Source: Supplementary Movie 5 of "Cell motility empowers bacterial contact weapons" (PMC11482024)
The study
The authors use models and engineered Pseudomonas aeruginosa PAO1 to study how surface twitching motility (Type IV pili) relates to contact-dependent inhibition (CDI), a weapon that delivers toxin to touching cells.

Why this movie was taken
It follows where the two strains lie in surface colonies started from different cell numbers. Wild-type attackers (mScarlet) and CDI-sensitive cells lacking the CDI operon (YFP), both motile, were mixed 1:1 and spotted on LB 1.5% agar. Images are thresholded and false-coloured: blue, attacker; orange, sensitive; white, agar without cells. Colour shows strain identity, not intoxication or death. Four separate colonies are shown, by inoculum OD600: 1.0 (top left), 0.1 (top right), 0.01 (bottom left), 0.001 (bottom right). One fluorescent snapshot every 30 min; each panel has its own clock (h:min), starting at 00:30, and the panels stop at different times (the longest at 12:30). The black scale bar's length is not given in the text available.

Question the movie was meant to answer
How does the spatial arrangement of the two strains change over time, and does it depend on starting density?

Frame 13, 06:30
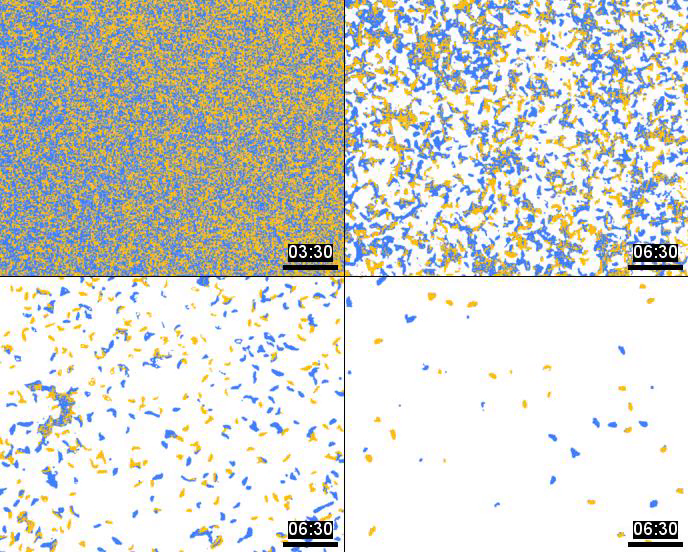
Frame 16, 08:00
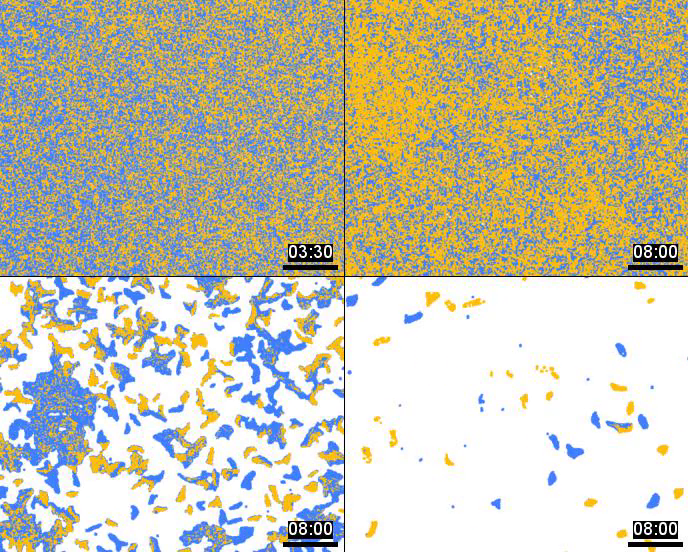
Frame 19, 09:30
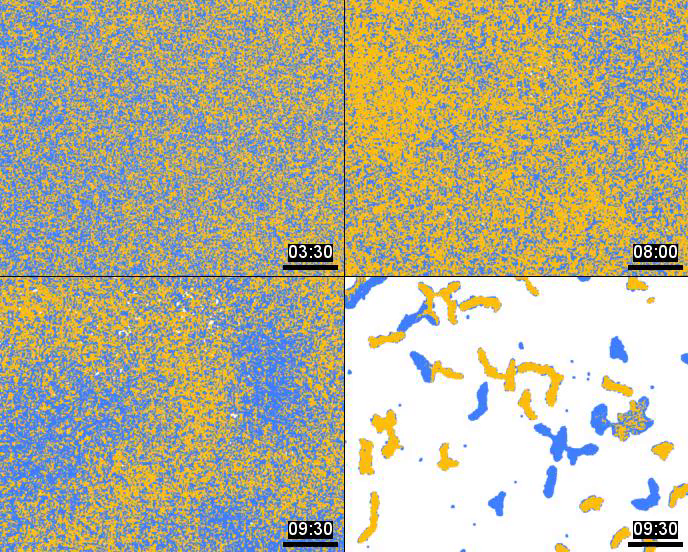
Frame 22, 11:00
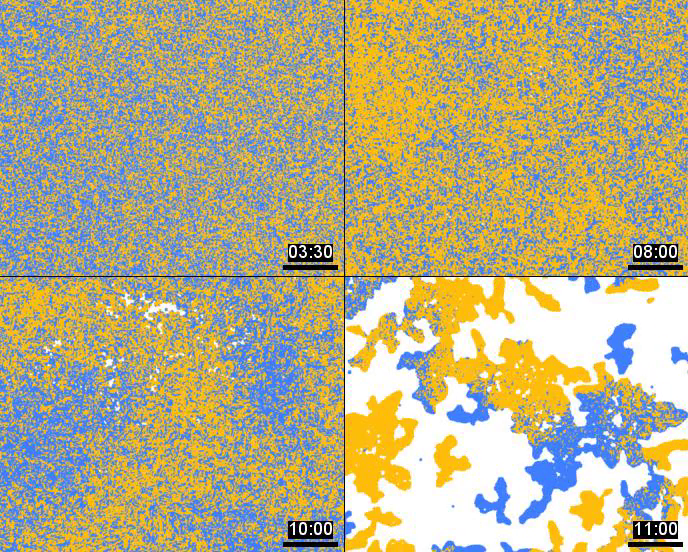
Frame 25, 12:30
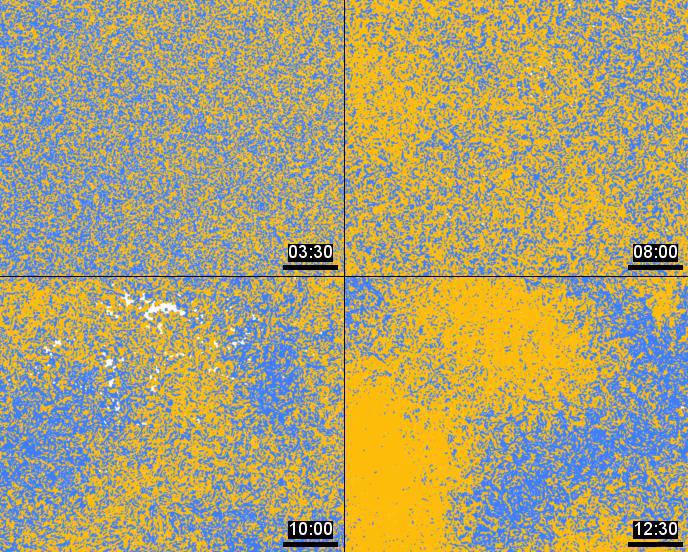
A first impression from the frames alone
Compact microcolonies loosen within about one snapshot at each density, when roughly half the agar is covered. Seen: in each sparse colony, smooth solid groups turn ragged, porous or finely speckled over much of the field within about 30 minutes. This happens at very different ages but at broadly similar cover by eye. At 11:30 in the OD 0.001 colony, the left sensitive territory and a smaller neighbouring sensitive group loosen together with the mixed centre, so contact with the other strain is not required. Inference: a field-wide cue such as secreted signal, surfactant, surface wetting or nutrient state could switch cells to vigorous twitching, besides the local crowding proposed in the notes. Known: P. aeruginosa makes quorum signals and rhamnolipid surfactants, but the movie measures neither. Thresholding could exaggerate how abrupt the change looks.

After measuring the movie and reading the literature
Bacterial clumps loosen just before filling the surface
In two of three sparse colonies on agar, tight clumps of Pseudomonas became loose and full of gaps shortly before the surface filled, while cell movement rose; the paper already reports that rise in movement, and what triggers it was not tested.

The cause could not be tested: there is no timelapse of non-motile, surfactant or signal mutants, and each density is one field. The claim of loosening at three densities also came out narrower than written.

Seen: founding cells grow into smooth clonal rafts, and in two of three sparse colonies (OD 0.01, 0.001) these become porous shortly before the agar fills. Pores per 1000 interior pixels go from 2.6 to 9.6 in one snapshot at OD 0.01, and from 0.6 to 6.6 over 1.5 h at OD 0.001. At OD 0.1 this measure falls, because gaps between merging groups look like pores, so that colony cannot support the claim. Brightfield Movie 4 shows tight rafts becoming loose rods, but from the same experiment. Movie 3 shows only an already loose layer.

A shared switch at half cover is not supported. At about 65% cover the two usable colonies differ two-fold in interior pores, though two fields cannot exclude a loose relation. Loosening does not seem to need the other strain: mixing adds nothing significant in any of 8 sparse frames once local cover is allowed for. Raw comparison was split 4 to 4, and neither pure group that the reader named is fully isolated.

Whether it starts locally is open. In OD 0.001, pores track local cover in 2 of 5 frames; in OD 0.01 they do not, and late correlations reverse. Deep cells move faster than edge cells in some Movie 4 timepoints, not others. A small group loosening an hour after a larger one was intact argues against group size alone and leaves a shared or spreading cue possible.

My preferred reading, inferred at about 60%, is that rafts loosen because twitching rises near confluence. Speed rises in all three sparse Movie 4 panels, yet from the noise floor, and in OD 0.001 it dips at 11:30 while cells are loose. The cue is untested.

The paper already has most of this: velocity peaks near confluence (Figs 3D, 4A, S10), motility is said to rise with surface density, and Fig 2C pictures patches breaking up between 10:00 and 11:00. The nearest other paper I opened, PMC10259483, links twitching to packing through substrate stiffness. What is left is a packing measure in two fields. Replicate fields every few minutes, with pilus and rhamnolipid mutants, would decide the trigger.

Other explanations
1. Field-wide cue (reader's idea; signal, surfactant, wetting, nutrients), about 20%. For: a small group of 1187 px roughens at 11:30, while a group of about 3300 px had no holes at 10:30, so time or shared state matters beyond size. Against: onset was patchy in the OD 0.001 field and two colonies at like cover differ two-fold. 30 min sampling cannot separate a fast wave from a simultaneous switch.
2. Group size alone, about 5%. For: larger groups more porous at OD 0.001 11:30 (rho 1.00, n=5) and OD 0.01 08:30 (rho 0.76, n=10). Against: not significant in most other frames, and the counterexample above.
3. Threshold, focus or gap-merging artefact as the main cause, about 10%. For: background is segmented by brightfield texture with adaptive thresholds; OD 0.1 shows gaps between groups mimic pores. Against: brightfield rods visibly loosen; smaller pores give the same trend.
4. Contact between strains, about 5%. For: 4 of 8 raw frames have mixed tiles more porous, and 1 of 3 at OD 0.1 after correction. Against: 0 of 8 sparse frames significant after allowing for local cover.

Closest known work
PMC11482024 (source; opened): nearest. Same cells and movies; density-linked motility rise, and a picture of patches breaking up. What is left: a measure of packing, in two fields, and a tentative local start in one.
PMC10259483 (opened at keyword passages): PAO1 forms dense, segregated colonies on soft gel and thin, mixed layers on stiff gel because twitching differs. Same link between twitching, packing and mixing; differs in being set by substrate under flow, not a change over time on one agar.
PMC11868832, PMC3110244, PMC8533327 (abstracts only): pilU motility and colony edge thickness; hardness, quorum sensing and rhamnolipid effects on swarming. Leads for the cue, not the same result.

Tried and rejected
My first version cited only the 11:30 pure-v-mixed comparison; all 8 frames split 4 to 4, so I replaced it with a test corrected for local cover. Raw pore counts per field grow partly with group area, so rates per interior pixel are used instead. First colour mask undercounted mixed areas. Raw frame difference in Movie 4 was dominated by background noise. Component-size test had few components late. Boxes for blue groups took in neighbouring material and are not used. Movie 4 occupied-area mask failed at confluent times: at OD 0.001 11:30 cell and background speed are equal (0.63 v 0.66). Searches returned no closer paper; the search covers titles and abstracts of open papers only.

